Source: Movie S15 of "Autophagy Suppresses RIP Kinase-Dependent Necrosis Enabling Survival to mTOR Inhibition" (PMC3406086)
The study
The authors treat human renal cell carcinoma lines with an mTOR inhibitor (CCI-779, temsirolimus), with chloroquine (CQ, which blocks lysosomal degradation and so autophagy), or with both, and test how the cells respond and whether the tumour suppressor VHL matters.

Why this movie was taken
It is one of 16 time-lapse movies comparing two cell lines (RCC4 and A498), each with and without VHL, under four conditions: normal medium, CQ, CCI-779, or both drugs. This one shows A498 cells without VHL (the line is VHL-mutant; the "with VHL" version has it re-expressed) in 40 µM CCI-779 alone. Single panel, greyscale transmitted light on an inverted microscope, apparently phase contrast; no fluorescent marker. Images every 10 min for 30 h. The related still figure uses 18 h of drug; exactly when drug was added relative to the first frame is not stated. The printed numbers at the top look like stage coordinates, not a clock. No scale bar.

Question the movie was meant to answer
How do the number, shape, movement, division and survival of these cells change, if at all, over the recording in CCI-779 alone?

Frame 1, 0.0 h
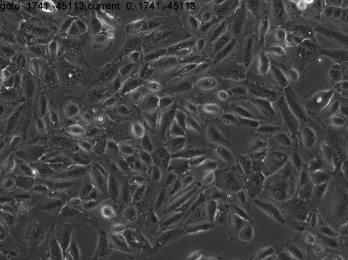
This is a nearly confluent sheet of A498 kidney carcinoma cells, which lack functional VHL. VHL normally marks HIF-α for destruction, so in these cells HIF signalling is expected to stay on even in oxygen. Their growth also depends on mTORC1, which promotes protein synthesis and restrains autophagy. CCI-779 binds FKBP12 to block mTORC1, and at a dose as high as 40 µM it probably also inhibits mTOR more directly. The expected result is slower growth and division and more autophagy. Without CQ, lysosomes should still be able to degrade and recycle what autophagy delivers, so the movie asks whether these cells survive mTOR inhibition with that route open.

At this point most cells look viable: they are attached and spread, many are spindle-shaped and lie alongside their neighbours in local bundles, and only a few cell-free gaps remain. Among them sit much larger, flattened cells with granular cytoplasm around the nucleus; the granules could be vesicles, lysosomes or lipid, and phase contrast cannot identify autophagosomes. A few rounded, refractile cells may be entering mitosis or detaching, and the small bright bodies are probably remnants of dead cells. Because the time of drug addition is unknown, this is a starting point for comparison, not necessarily an untreated state.

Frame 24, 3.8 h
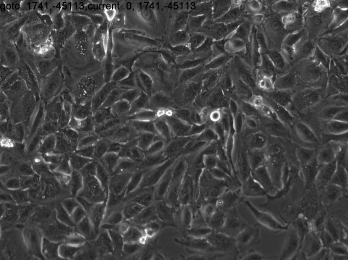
The sheet is still attached and mobile, with no sign of general collapse. Cells have slid past one another and exchanged neighbours, and they have spread into several of the cell-free gaps, which shrink from about 6% to 3.5% of the field. The adhesion turnover and actin-driven protrusion needed for movement therefore still work in CCI-779. Many plump oval cells now look flatter and more polygonal, with thin bright margins in place of broad soft halos, although contrast rises overall and a focus change may contribute.

Cells are also dividing. Few round up in the first hour: one retracts at 0.3 h, blebs at 0.7 h and is almost back in the sheet by 1.0 h. Strong rounding becomes more frequent from about 1.8 h. A blebbing cluster near 2 h is followed by two paler rounded cells, possibly daughters, around 3 h another cell forms a figure-eight typical of cytokinesis, and a sphere at 3.6 h is a small pair by 3.8 h. mTORC1 inhibition mainly slows growth and G1 progression, so cells already past G1 could still divide. Several bright, lumpy clusters come from smooth spheres and soon fade, as blebbing daughters do, so mitosis explains them better than apoptosis, although some death is possible. Cell number shows no obvious net change.

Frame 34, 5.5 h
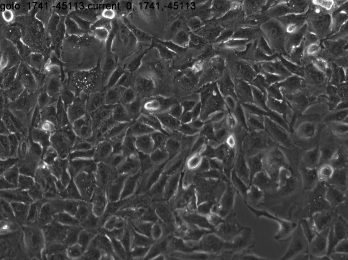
Cells are still completing mitosis in CCI-779. Several cells round up smoothly by 4.1 h, including one beside the remaining gap. By about 4.6 to 5.0 h they have become lumpy pairs, and by 5.5 h most have flattened back into the sheet. Another cell, in the middle of the sheet, pinches into a dumbbell from 4.6 to 5.1 h, and its two halves then stay pressed together. This order fits division: cortical tension rounds the cell, the actomyosin ring splits it, pressure drives blebs at cytokinesis, and the daughters reattach. The persistent bright cluster at the sheet's upper edge does not follow this order and could be dead material.

New rounded cells at 5.5 h suggest that entry into mitosis continues. These cells had probably passed G1 before mTORC1 inhibition could hold them, so this does not rule out a later slowdown. Cells have also covered the lower gap, while a spindle-shaped cell in the remaining gap has extended branched protrusions.

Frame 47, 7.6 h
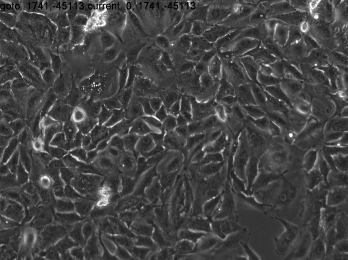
The cells are still dividing in CCI-779, with several rounds of mitosis completed in this interval. One cell in the middle of the sheet stays rounded until about 6.1 h, becomes a lumpy pair by 6.6 h and has flattened by 7.6 h. Near the top right, another is round at 7.0 h and leaves two paler cells side by side at 7.6 h. Two more change from smooth spheres to bright, blebbing clusters by 7.6 h; one passes through a pair, suggesting cytokinesis, but the other's fate needs later frames. Fresh rounding elsewhere means entry into mitosis has not stopped, although these cells could still have passed G1 before the block.

Rounding is not always mitosis: a bright spindle cell near the centre moves up the sheet and partly re-spreads without visibly splitting. At the right, a large cell thickens around its nucleus beside curling membrane ruffles, probably retracting part of its lamella. The lower gap persists as its bordering cell shortens its long process, so movement there is remodelling rather than closure.

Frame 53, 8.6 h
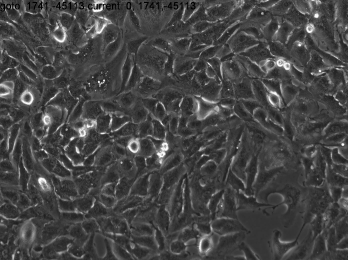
The cells are still entering and finishing mitosis in CCI-779, and several divisions can be followed to re-spreading. The blebbing cluster in the lower sheet resolves into two rounded cells by 7.8 to 8.0 h and flattens by 8.6 h, so its blebs fit cytokinesis and early re-adhesion, not apoptosis. A smooth sphere above it splits within one frame and its pale daughters begin spreading by 8.0 h; its neighbour then rounds and becomes a small pair by 8.6 h. This fast step fits actomyosin ring closure. The upper-edge cluster I thought might be dead has loosened and dimmed, which suggests a spreading cell.

More rounded cells are present than at 7.6 h. Probably many are mitotic, although one field cannot establish a rising rate, and they may still be past the G1 block. There is no clear wave of death. Cells beside the lower gap curl and retract their lamellae, leaving it open.

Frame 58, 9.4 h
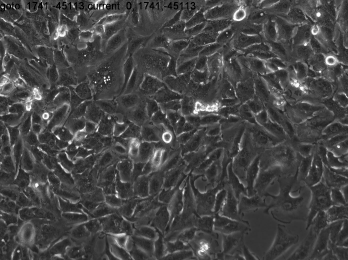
The cells rounded at 8.6 h have now mostly divided, which confirms that they were mitotic and that CCI-779 has not blocked progression through M phase. The bright, spread cell near the centre gives the clearest sequence: it retracts and rounds by 8.8 to 9.0 h, furrows at 9.3 h and is an elongated, blebbing pair by 9.4 h. Rounding to cleavage takes only about half an hour, so its spindle probably assembled and passed its checkpoint without long delay. At least five other cells split or bleb in the same way, and the pair just right of the left-centre has already begun re-spreading.

New spheres near the top, at the right and near the centre show that mitotic entry continues. If drug was present from the start, these cells were probably already in S or G2 then, so a G1 delay could still appear later.

One small, compact refractile body at the left neither splits nor spreads and is probably a dead cell. Beside the lower gap, a retracted cell has re-spread its lamella, but the gap remains.

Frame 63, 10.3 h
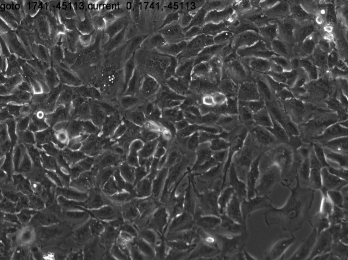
The cells are still completing mitosis in CCI-779, but fewer smooth spheres remain by 10.3 h because most have divided. The sphere at the top pinches into a figure-eight at 9.6 h, blebs at 9.8 h and has largely flattened by 10.3 h. The one near the centre stays round until 9.6 h, becomes a blebbing, elongated cluster at 9.8 h and then pales as it re-spreads. Another, at the bottom, goes from rounding to a lumpy pair and back into the sheet in under an hour, so cleavage and re-adhesion still work.

The central pair behaves differently: its blebs subside by 9.6 h, but the daughters stay round and joined at 10.3 h, probably because they are slow to re-adhere.

Cells at the top right and lower left edge round up and bleb, and two paler cells on the left may be rounding. Mitotic entry therefore probably continues; the dip in spheres is too brief to show a G1 block. The small refractile body stays unchanged, as expected of a dead cell. Beside the gap, one cell retracts into a bright spindle while its neighbour keeps a broad lamella, so the gap stays open.

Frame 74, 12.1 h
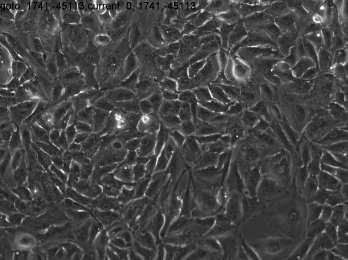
The cells are still completing mitosis in CCI-779, but fewer are rounded at 12.1 h than at 9 to 10 h. A cell that was pale and rounding on the left is a pair at 10.4 h. The bright spindle cell beside the gap bursts into blebs at 10.4 h without first becoming a sphere, and small polygonal cells lie there by 11.1 h, which fits division too. The slow central daughters flatten by about 10.6 h, so their re-adhesion was only delayed. A cell left of centre is a sphere at 11.4 h, furrows at 11.6 h and is a lumpy pair by 11.8 h, as in cytokinesis. To its right, sisters born near 9.8 h migrate apart; one flattens, while a bright body remains at the other's position, perhaps a slow daughter or a dying one. Falling mitotic numbers would suit a G1 delay, but cells could simply be between divisions.

The small body I called dead and unchanged is not inert: it becomes lumpy from 10.6 h and dims by 12.1 h. That could be fragmentation and clearance, or a delayed division.

A large cell in the upper sheet slowly thickens and retracts, possibly entering mitosis. Beside the gap, the flat cell advances its lamella and narrows the opening, so protrusion persists.

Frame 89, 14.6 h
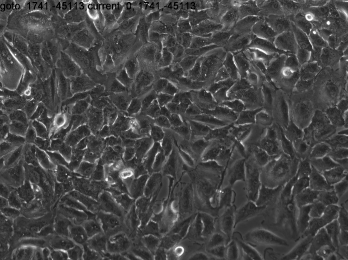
The cells resume entering mitosis in CCI-779, so the dip near 12 h was a lull, not a lasting G1 block. If drug was present from the start, some cells dividing by 14.6 h may have crossed G1/S in it, so the idea that all were already past G1 is weaker. G1 could still be lengthened.

The large, thickened upper cell was indeed pre-mitotic, and it seems to divide abnormally. It is a sphere from 12.3 to 12.9 h, about a third wider than the mitotic cell beside it, then a many-lobed blebbing mass at 13.1 h that separates into three main rounded bodies; three paler cells are re-spreading by 14.1 h. This suggests a multipolar division, which abnormal centrosome clustering can cause in tetraploid cells (PMC3208627), although one body could be a neighbour's daughter. Its neighbours also divide, as does a sphere at the lower left. The left-of-centre cluster has flattened, supporting cytokinesis. Below it, one cell becomes lumpy while the next rounds and elongates by 14.6 h, probably in anaphase.

Other outcomes are open. A left-hand cell carrying a bright granular body contracts, spreads and contracts again without splitting so far, while a body near the left edge shrinks and stays refractile, probably dying. Spreading cells now occupy much of the lower gap.

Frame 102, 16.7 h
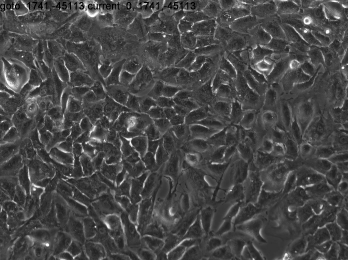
The cells are still completing mitosis in CCI-779, but by 16.7 h almost no bright mitotic spheres remain, so entry has probably dipped again. As the dip near 12 h reversed, this one doesn't establish a G1 block.

The left-hand cell that was contracting again at 14.6 h goes on to mitosis: it retracts its tail, is a sphere at 14.9 h, a blebbing cluster at 15.2 h and has spread by 16.1 h, probably as daughters. The elongated cell to its lower right also cleaves and flattens by 15.2 h, supporting anaphase. The sphere at the bottom pinches into a figure-eight, and one at the right goes from sphere at 15.6 h to a pair at 16.1 h, leaving paler daughters at 16.7 h.

The left-edge body I called dying becomes lumpy, then dims as a granular, ringed cell appears there. It may have re-spread, or a neighbour may have engulfed it. Above it, a large flat cell retracts and thickens around vesicle-like bodies, from stress or before mitosis. Bordering cells reshape their lamellae, but the lower gap stays partly open.

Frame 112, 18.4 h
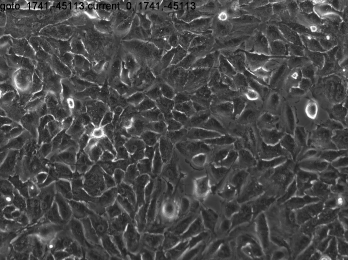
Cells are again rounding up for mitosis in CCI-779, so the dip at 16.7 h was another lull. In the upper left, a spread cell retracts onto thin fibres by 17.1 h, blebs as an elongated cluster at 17.6 h and has flattened by 18.1 h. That fits one quick division, with daughters rebuilding their adhesions within about half an hour. By 18.4 h a cell at the top has stayed spherical for most of an hour, a large flat cell on the right has abruptly pulled in, and a star-shaped cell left of centre still hangs on retraction fibres; these are probably before or in early mitosis.

Some cells may be dying: a small sphere below the dividing cell turns lumpy by 17.9 h but then compacts instead of spreading, and another at the upper right shrinks. Early apoptosis or delayed daughters could explain either.

The large vesicle-bearing cell on the left stays contracted without dividing, so stress remains possible. Spreading cells close most of the lower-right gap, while retraction opens space near the lower centre.

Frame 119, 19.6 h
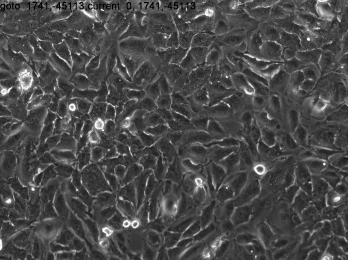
The cells are passing through another burst of mitosis in CCI-779, nearly 20 h into the recording, so any G1 delay is incomplete. The large right-hand cell that had pulled in is indeed mitotic: it is a sphere by 18.6 h, a lumpy cluster at 18.9 h, and by 19.6 h has rebuilt a broad lamella. To its upper left, a cell splits by 18.6 h and flattens within the hour. Two lower-left spheres cleave one after the other, and a new sphere at the right shows that mitotic entry continues. A small upper-right body also dims into flat cells by 19.4 h, favouring a delayed daughter over apoptosis.

Other cells are less certain. The vesicle-bearing left cell goes from long contraction straight to bright lumps without a clear sphere, so death is plausible. The star-shaped cell I called probably mitotic also blebs without one, leaving two compact bodies: slow daughters or dying fragments. The small left-hand sphere still fails to spread, which makes death likelier.

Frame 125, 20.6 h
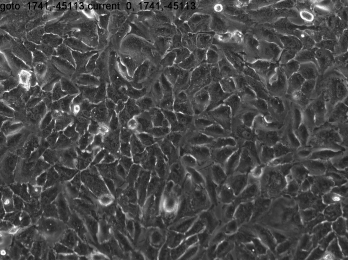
The cells are still dividing and re-spreading in CCI-779. The right-hand sphere of 19.6 h turns into an elongated, blebbing cluster by 19.9 h and has largely flattened by 20.4 h, which fits mitotic exit, though no furrow is resolved. In the upper sheet another cell thickens by 20.1 h, furrows into a dumbbell at 20.4 h and blebs at 20.6 h, so contraction to cleavage takes about 20 minutes. The paired lower-left daughters flatten by about 20.2 h, and the gap beside them then closes as cells spread. A large oval cell at the top right and another beside a big flat cell at the lower left round up, probably entering mitosis.

The two bodies left by the star-shaped cell dim and loosen, favouring slow daughters over dying fragments. The vesicle-bearing left cell instead compacts into an irregular, bleb-edged body, making death likelier, and the small sphere near it still does not spread. A small sphere at the top also stays round all hour: mitotic delay or death.

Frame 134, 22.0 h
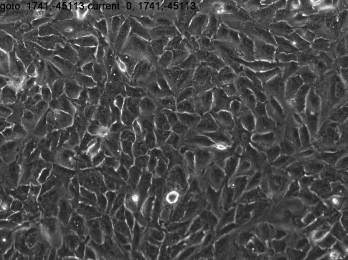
The cells are still completing mitosis in CCI-779, though fewer are newly rounding by 22.0 h. As earlier dips reversed, this one does not show a G1 block. The oval cell at the lower left becomes lumpy by 20.9 h and flattens by about 21.2 h, and the upper-sheet pair has re-spread by 20.9 h. The top-right oval and a cell at the bottom edge also bleb and then fade into the sheet, consistent with mitotic exit. The large cell below centre pulls in by 20.9 h and stays spherical past 22.0 h. That is longer than the half hour or so seen in others, so its spindle checkpoint may be holding it.

The small left-hand sphere I called likely dead widens and flattens from 20.9 h, so it was more probably a slow daughter. The vesicle-bearing cell abruptly loses its bright, raised form between 21.2 and 21.5 h, through re-spreading or lysis. A small compact body appearing by 20.9 h at the lower left does not spread, so death is possible.

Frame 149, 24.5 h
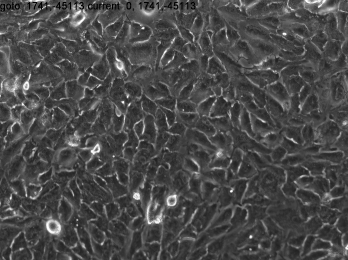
The cells are still dividing in CCI-779 at a day into the recording, but mitosis looks sparse and one cell is failing to complete it. A cell at the lower right rounds by 22.5 h, is a lumpy cluster at 22.9 h and has nearly flattened by 23.2 h, so normal division still takes under an hour. At the lower left, a raised cell contracts slowly over about an hour, becoming a sphere by 23.9 h, probably entering mitosis; another rounds at the top edge.

The sphere below centre has now stayed round for about 3.5 h without cleaving and has shrunk by about a quarter. That strengthens the case for prolonged spindle-checkpoint arrest, or death following it. The compact body to its left also never spreads, making death likelier. A bright spindle cell right of centre compacts by 22.5 h, then dims into granular material by 24.5 h, through death and clearance or re-spreading.

Between the sphere and the compact body, a cell pulls in its curled, ruffled edge, yet the sheet stays confluent, so losses remain isolated.

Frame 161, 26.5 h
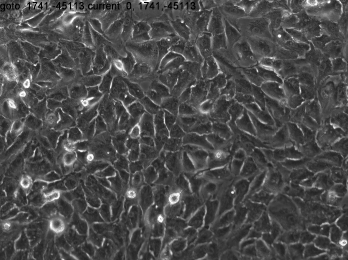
The cells are rounding up again in CCI-779, but more of them now stall, so mitotic exit or re-adhesion looks less reliable than earlier. Normal division still occurs: in the upper sheet a cell is bright and round at 25.5 h and almost back in the sheet by 25.9 h. The lower-left sphere I expected to divide, though, stays round for more than 2 h, and the one below centre is still uncleaved about 5.5 h after pulling in. Both fit prolonged checkpoint arrest, though only a chromosome marker could show this. The drug need not be the cause: in the untreated companion movie one cell has by this time stayed round for about 13 h.

Two bright bodies separate near the left edge from 25.5 h but stay compact, as slow daughters or dying cells would. A small left-hand cell condenses by 24.9 h and never spreads, and the ruffled cell below centre flattens beside a small persistent refractile body; either body may be a dying cell or remnant.

By 26.5 h several left-hand cells are contracting, including one lower-left cell that rounds over about an hour, probably entering mitosis. The surrounding sheet remains confluent.

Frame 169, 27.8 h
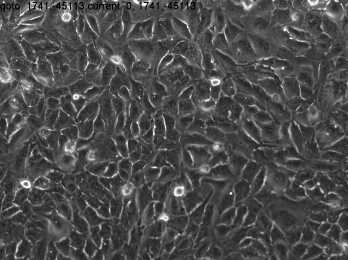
The cells are still entering mitosis in CCI-779, but not every rounded cell divides. The large lower-left sphere spreads steadily from 26.7 h into a broad, pale cell by 27.8 h with no furrow seen. That could be mitotic slippage, leaving one tetraploid cell, or non-mitotic rounding; DNA is not visible. The oblong cell just above it bursts into bright blebs at 26.7 h and is almost back in the sheet by 27.2 h, which fits cytokinesis better than death.

The paired bodies near the left edge, which I left open as slow daughters or dying cells, loosen into pale, granular cells by 27.8 h, so slow re-adhesion is likelier. The sphere below centre stays uncleaved after about 7 h, and a left-hand one has become compact and lens-shaped; arrest or death fits both.

An upper-left cell blebs as it contracts at 26.8 to 27.0 h and leaves a smooth, compact sphere with granular material beside it. Blebs before a lasting sphere reverse the order of ordinary mitotic rounding, so this could be a slow daughter after an unseen cleavage, or a dying cell. In the upper sheet, another blebs at 27.0 h, then compacts without spreading, so it may also be dying. The sheet remains confluent.

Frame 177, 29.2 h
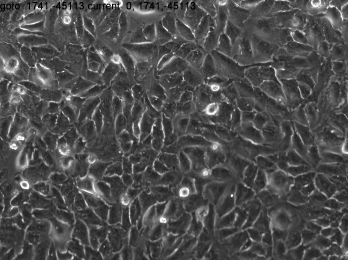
The cells can still divide quickly in CCI-779 at 29 h. Near the left edge, one rounds abruptly from the sheet by 28.7 h, pinches into a dumbbell at 29.0 h and is a separated, lumpy pair by 29.2 h. Rounding to cleavage takes about 20 minutes, as fast as divisions near 20 h, so the spindle and actomyosin ring still work in cells that proceed.

Near the centre, another cell draws in gradually, from a bright crescent at 28.0 h to a smooth oval by 29.2 h, probably entering mitosis. Several large, flat left-hand cells also thicken or curl their edges.

The stalled cells remain a minority. The sphere below centre is uncleaved after about 8 h and has lost about 40% of its area since 21.5 h. The upper-left sphere stays compact after about 2 h, and a second body is now visible beside it; slow daughters or a dying cell and its fragments would both fit. A small left-hand sphere abruptly loses its form at 29.0 h, through re-spreading or lysis. The large cell I described as spreading without a furrow stays raised and has narrowed again, so its spread state was not stable. The sheet remains confluent.

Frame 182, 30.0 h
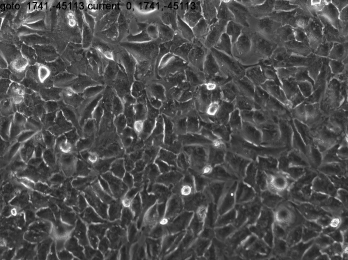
The cells are still finishing mitosis in CCI-779 at the end of the recording. The left-edge pair flattens by 29.5 h, within about 20 minutes of separating. The elongated cell beneath it blebs at 29.5 h and is nearly flat by 30.0 h, probably after cytokinesis. To its lower right, a contracted, angular cell becomes a string of blebs at 29.3 h, two separate masses at 29.5 h, then sinks into the sheet, so division is likelier than death. Its lack of a clear sphere weakens my earlier use of that sign as evidence for death.

The thick upper-left cell contracts into a bright, angular body, and another rounds left of centre, both probably entering mitosis. The lens-shaped lower-left cell, compact since about 27 h, flattens from 29.5 h with no furrow seen, so it was alive. The oval near the centre remains uncleaved, while the sphere below centre, round for about 9 h, suggests prolonged arrest or death.

Over 30 h, the confluent, motile sheet keeps dividing with only isolated stalls or probable deaths. Any G1 block is therefore incomplete. The untreated companion sheet also fills its gaps, keeps dividing and contains long-rounded cells, so CCI-779 alone causes no obvious harm here, though a modest slowing cannot be excluded without full counts.

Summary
A498 cells need mTORC1 for protein synthesis and growth. CCI-779 should slow G1 and raise autophagy, while lysosomes, free of CQ, should still recycle the cargo. In other kidney cancer lines temsirolimus raised the G1 fraction and autophagy without apoptosis (PMC3551765). Neither mTORC1 activity nor autophagy is visible here.

The sheet survives and keeps cycling. At 0 h many cells are plump or spindle-shaped, in local bundles with some gaps. By 3.8 h they look flatter, have exchanged neighbours and begun covering the gaps. Cells repeatedly retract, round, cleave, bleb and re-spread, often within an hour, so cortical contraction, the cytokinetic ring and adhesion still work. Few cells round in the first hour; rounded cells are then abundant near 9 h and 18 to 20 h and sparse near 12, 16.7 and 22 h. Cell-free area falls from about 6% of the field to almost none, leaving a confluent, more polygonal sheet. From about 22 h a few cells stay round for hours, and by 30 h small, compact bodies are scattered through the sheet: some probably dying, others perhaps slow daughters. Rapid division still occurs at 29 h.

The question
The movie answers most of this. Survival of most cells, continued movement and division are clear: mitoses are evident at 9.4 h and still completed at 29 to 30 h. Shape shifts from plump or spindle-like at 0 h to flatter and polygonal by 16.7 to 24.5 h, although crowding alone could do this and the untreated sheet does the same. Cell number probably rises, because divisions far outnumber probable deaths and gaps close, but I did not count all cells, and migration across the field edge also matters.

The companion A498 movies set the scale. Untreated cells without VHL also become confluent, and a rough count by eye gives about 30 divisions in each field from 8.6 to 16.4 h. Cells re-expressing VHL stay confluent in CCI-779 too. Only the combination with CQ strips the sheet here: cell-free area grows from about 5% to half the field, and most remaining cells are round or clumped. So CCI-779 alone is mainly tolerated, and blocking lysosomes makes the difference. One contrast remains: rounding is scarce in the first hour in both CCI-779 movies but frequent in the untreated one. This could be an early drug effect or a difference in handling, since the time of drug addition is unknown, and one field each cannot exclude modest slowing.

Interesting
1. One cell below the centre stays round for about 9 h, whereas others cleave within half an hour; another stays round for over 2 h, then re-spreads with no visible furrow. These could be checkpoint arrest and mitotic slippage, or death and non-mitotic rounding. An untreated cell stays round for about 17 h, so such stalls are not specific to the drug. My confidence in the mechanism is low. H2B imaging with a caspase or membrane-permeability dye would separate these fates.

2. Daughters re-spread at very different speeds: some within 20 minutes, others remaining compact for hours. Variable recovery of integrin adhesion or limited space in a crowded sheet could explain this. The variation is fairly sure, its cause is not. Lineage tracking with a paxillin reporter at several densities would test it.

3. Very large, flat cells persist among small ones, some with refractile perinuclear granules (9.4 h). They are already present at 0 h, so the drug need not have made them. One large upper cell rounds at 12.3 h and separates into apparently three re-spreading cells by 14.1 h, as in a multipolar division, so some may be polyploid and still cycling rather than senescent. My confidence is moderate, because a neighbour divides beside it. DNA content, centrosome, senescence and LAMP1 staining would help.

